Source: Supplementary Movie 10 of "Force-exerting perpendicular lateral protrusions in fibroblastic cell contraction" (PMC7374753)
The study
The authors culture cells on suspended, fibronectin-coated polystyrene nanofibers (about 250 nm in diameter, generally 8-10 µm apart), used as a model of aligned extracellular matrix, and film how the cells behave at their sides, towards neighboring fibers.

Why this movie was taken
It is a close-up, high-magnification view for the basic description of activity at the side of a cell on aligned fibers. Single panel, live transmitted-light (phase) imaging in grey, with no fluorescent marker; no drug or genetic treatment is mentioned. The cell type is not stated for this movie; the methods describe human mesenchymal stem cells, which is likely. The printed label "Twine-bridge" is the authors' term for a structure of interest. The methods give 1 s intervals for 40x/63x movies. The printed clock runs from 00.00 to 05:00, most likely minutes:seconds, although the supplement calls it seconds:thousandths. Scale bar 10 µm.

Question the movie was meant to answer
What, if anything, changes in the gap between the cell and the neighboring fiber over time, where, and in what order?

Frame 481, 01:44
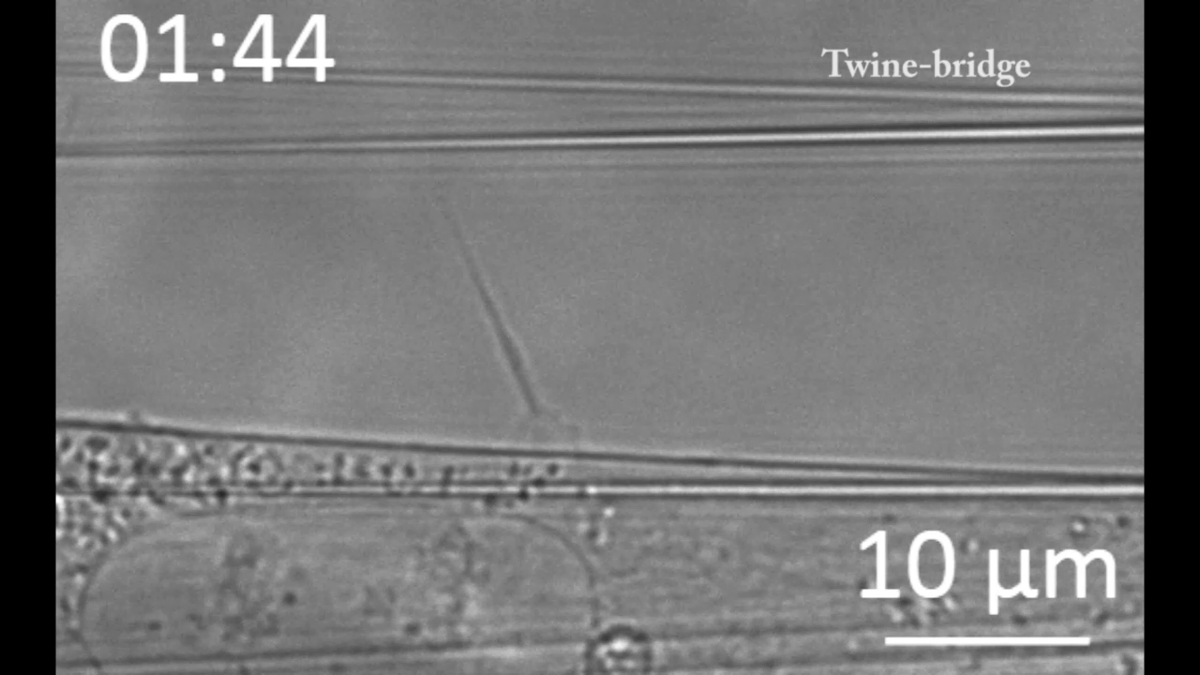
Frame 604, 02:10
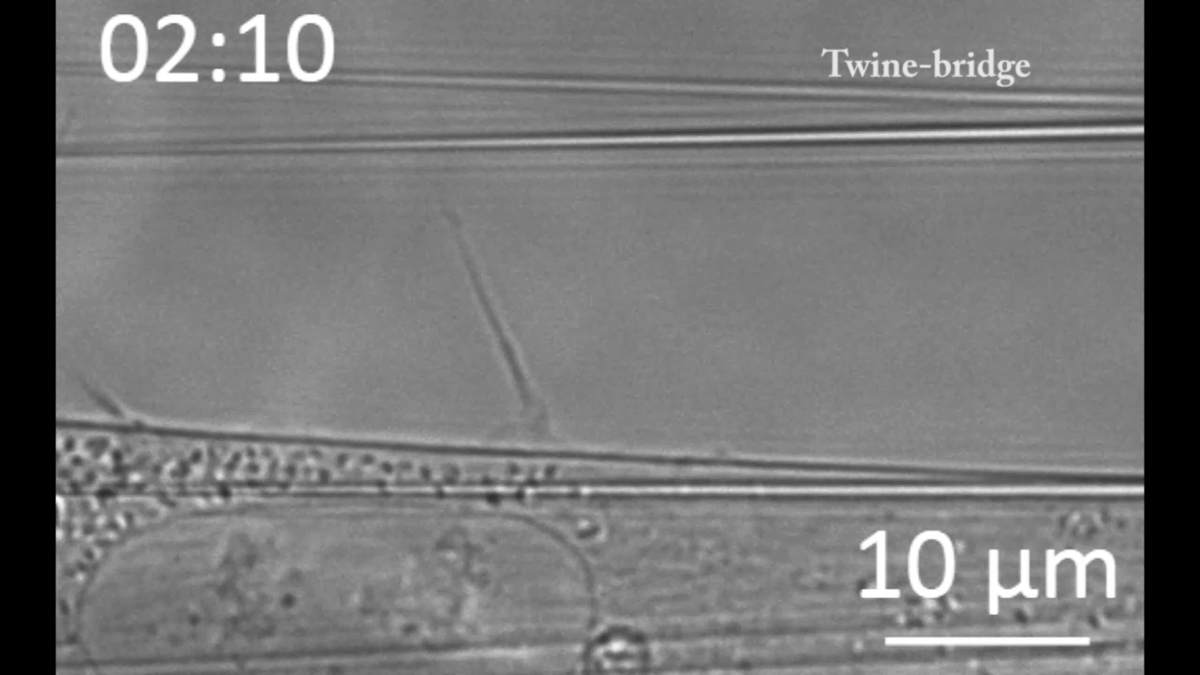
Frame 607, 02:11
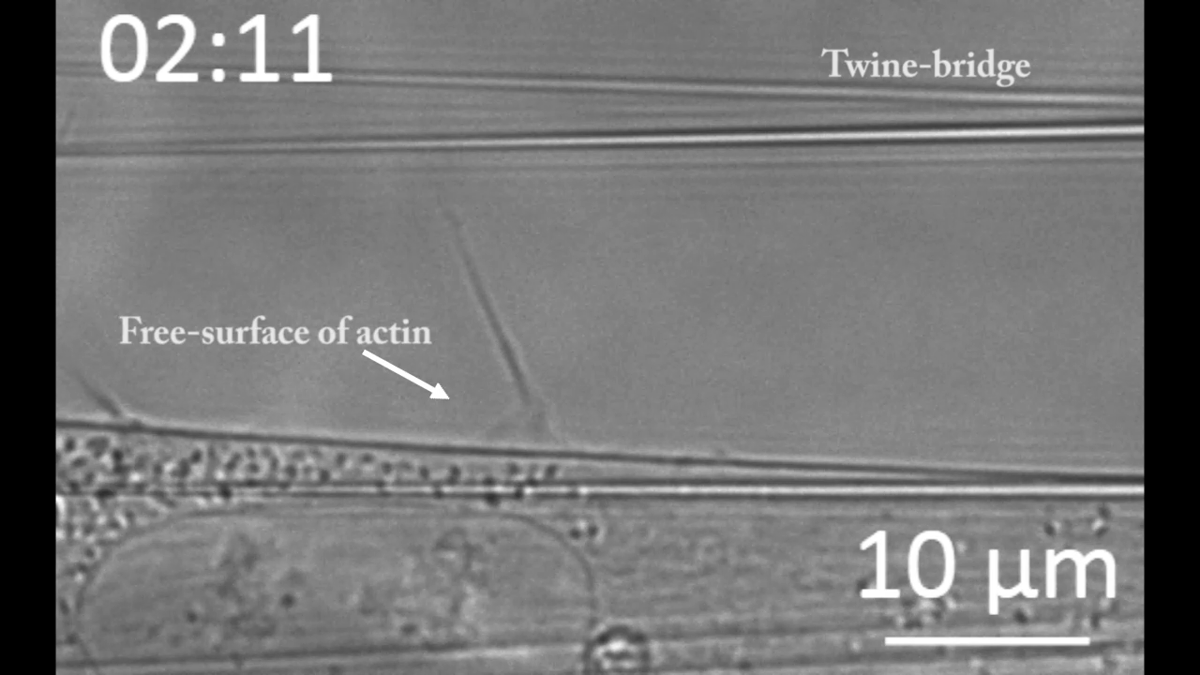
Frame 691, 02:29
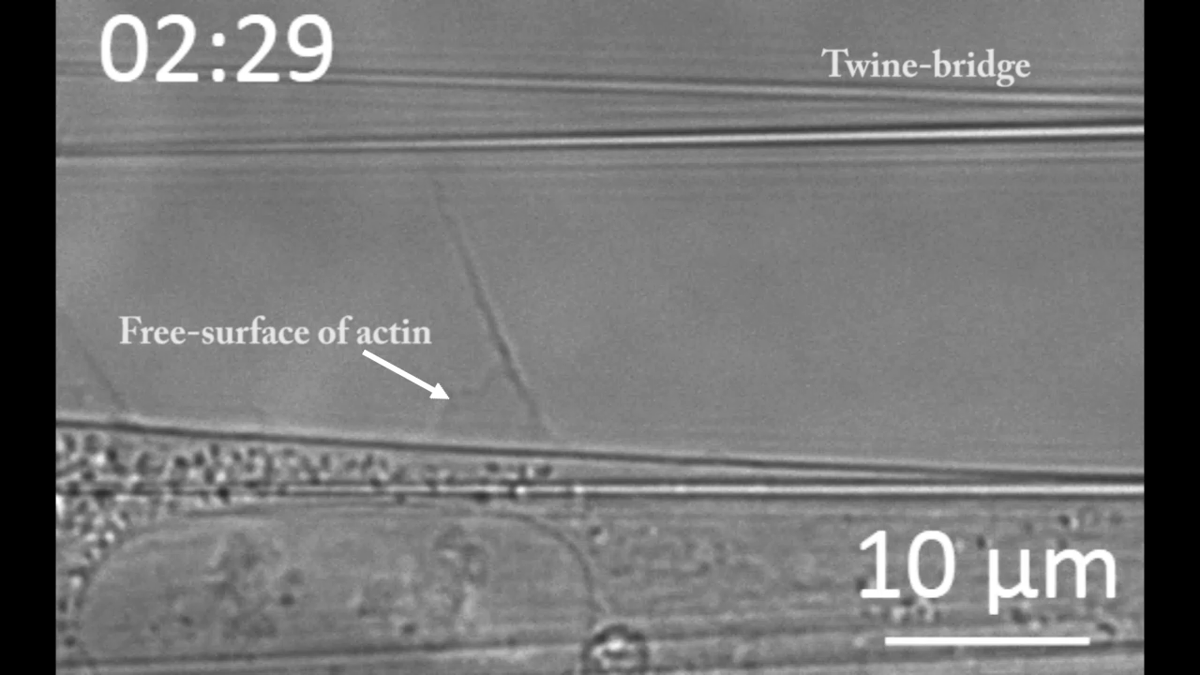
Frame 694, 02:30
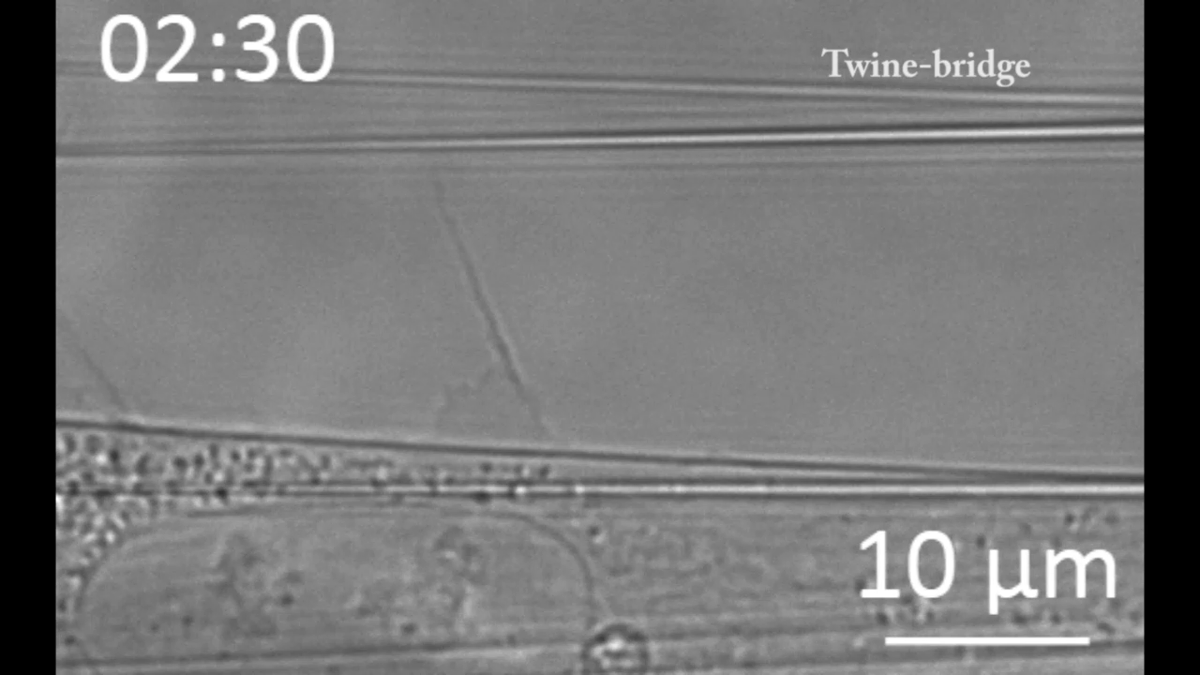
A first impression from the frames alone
Folding of a strand's overshooting end onto the fiber coincides twice with membrane growth back along the strands. Seen: the first strand's thread beyond the fiber leans over, lies close to the fiber by 01:24-01:31 and disappears, and the first sheet appears at the strand's root from about 01:31. Later a second thread crosses the fiber at about 04:33 and folds into a V at 04:44-04:50. From about 04:45 a new faint edge and a dark swelling appear along the first shaft. The companion protrusion never visibly crosses the fiber and never makes a sheet. Inference: wrapping or seating of the tip, rather than first touch, may trigger sheet growth 14 µm away, through a rise in strand tension or through membrane and actin flow. The sheet did not start at the apparent first engagement (about 24-27 s) but roughly a minute later, when the overhang folded. This rests on two coincidences in one cell, and the sheet was already growing before the second one.

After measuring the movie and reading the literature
Strand's tip folds as sheet starts, once
In one cell, a thin strand that overshoots a neighboring fiber folds down onto it just as a small, short-lived flap appears at the strand's base, but the lasting sheet starts half a minute later, and in the two other strands that could be checked the sheet was already there before the fold.

The test that would decide this, many strands scored for contact, fold and sheet onset, cannot be run here. The order test that can be run came out against the first reader's trigger: the fold preceded the lasting sheet in 1 of 3 strands, two of them in one cell and one in printed stills.

The first fold is real. The overhang stands upright to about frame 260, leans from about 277, pauses, and drops onto the fiber at about 405-440. At the base a small foot exists well before this. It widens faintly during the lean; a distinct right fin appears at about 405 and a left wing at about 455. So there is a near-coincidence, but the fin comes about 6 s before the tip is seated, and this first sheet shrinks back at about 520-600. The lasting lamellum starts at about 600-610, about 35 s after the fold, with no tip event detected.

The second match fails on order. The second thread folds into a V at about 1294-1318. The sheet between the strands had reached the fiber at about 1205, and the swelling on the first shaft was present from about 1105-1150. Only a late restart of that swelling's climb, at about 1305-1310, coincides. Altogether 3 of 6 timed starts fall in or just after a fold, against about 1.3 expected by chance; this hand estimate is after the fact and the starts are not independent.

The paper partly contains the finding. It says that a lamellum forms after engagement, and its Fig. 3a cartoon draws the overhang upright before, and hooked along the fiber when, the lamellum appears. The passages read give the fold no role. In Fig. 3b Example 2 the base is forked and a lamellum and secondary twine are present while the overhang is upright, so folding is not required. Example 1 looks like this movie, by eye; if so its 0'' and 30'' labels shorten a delay of about two minutes. Figs. 1, 5, 6, MOESM2 and MOESM19 were not opened.

None of the 4 other movies could test it. Coiling of protrusions on fibers (PMC10497540) and a lamellipodium at a bound filopodium (PMC3791455) are known relatives.

Seen: one fold with one flap, and growth before the second fold. Inferred: intermittent advance up an engaged strand, with the overhang settling alongside. Untested: any cause. A permissive role for tip seating is not excluded (about 10%).

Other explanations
1. Folding or seating of the tip triggers or boosts membrane growth (about 10%). For: 3 of 6 starts near a fold, including the faint widening during the lean. Against: fin before seating; lasting sheet 35 s later; bridge sheet at the fiber before the second fold; Example 2 has the sheet first.

2. Shared cause: one ruffling episode or change in tension moves tip and base together (about 15%). For: strand and base are one structure, and bumps elsewhere on the flank are active. Against: no travelling flank wave seen reaching the root near frame 400. No actin or tension marker, so untested.

3. Delayed maturation of first engagement, independent of the fold (about 10%). For: the lasting sheet follows engagement of the first strand by about 1.7 min. Against: a single delay cannot test it, and a foot is present at once.

4. Imaging artefact (about 2%): drift is small and both ends were measured separately.

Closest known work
Nearest: PMC7374753 (source, opened): same sequence of engagement then lamellum, and the hooked overhang drawn with the lamellum; does not claim folding as the trigger. What is left as new is only the timing in one cell: a transient flap within the fold, and the lasting sheet about 35 s after it.

PMC10497540 (opened at passages): leading edges of protrusions coil round suspended fibers; same fiber system and wrapping, but not a lateral strand's overhang nor a sheet at its base.

PMC3791455 (opened at passages): in macrophages a bound filopodium holds on, then a local lamellipodium protrudes (contact at 33 s, lamellipodium 33-57 s); tip contact then sheet, different cell and target, no folding.

PMC4167701 and PMC6689027 (seen in search only, not opened): filopodial adhesions linked to lamellipodium cycles or to force; not fibers.

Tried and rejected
A first flank kymograph followed the wrong line and was discarded (lower two panels); redone in a check. An automatic shaft tracker left the strand and was not relied on; replaced by fixed-row and offset-line kymographs. The node kymograph has tracking drop-outs and was used only after about 1275, where fixed rows agree. A long flank kymograph looked for a wave reaching the root near frame 400: none seen; it does show the moving lamellum corner, so it can detect such motion. Low-magnification movies could not be scored. First contact of either strand with the fiber was not resolved to a frame.

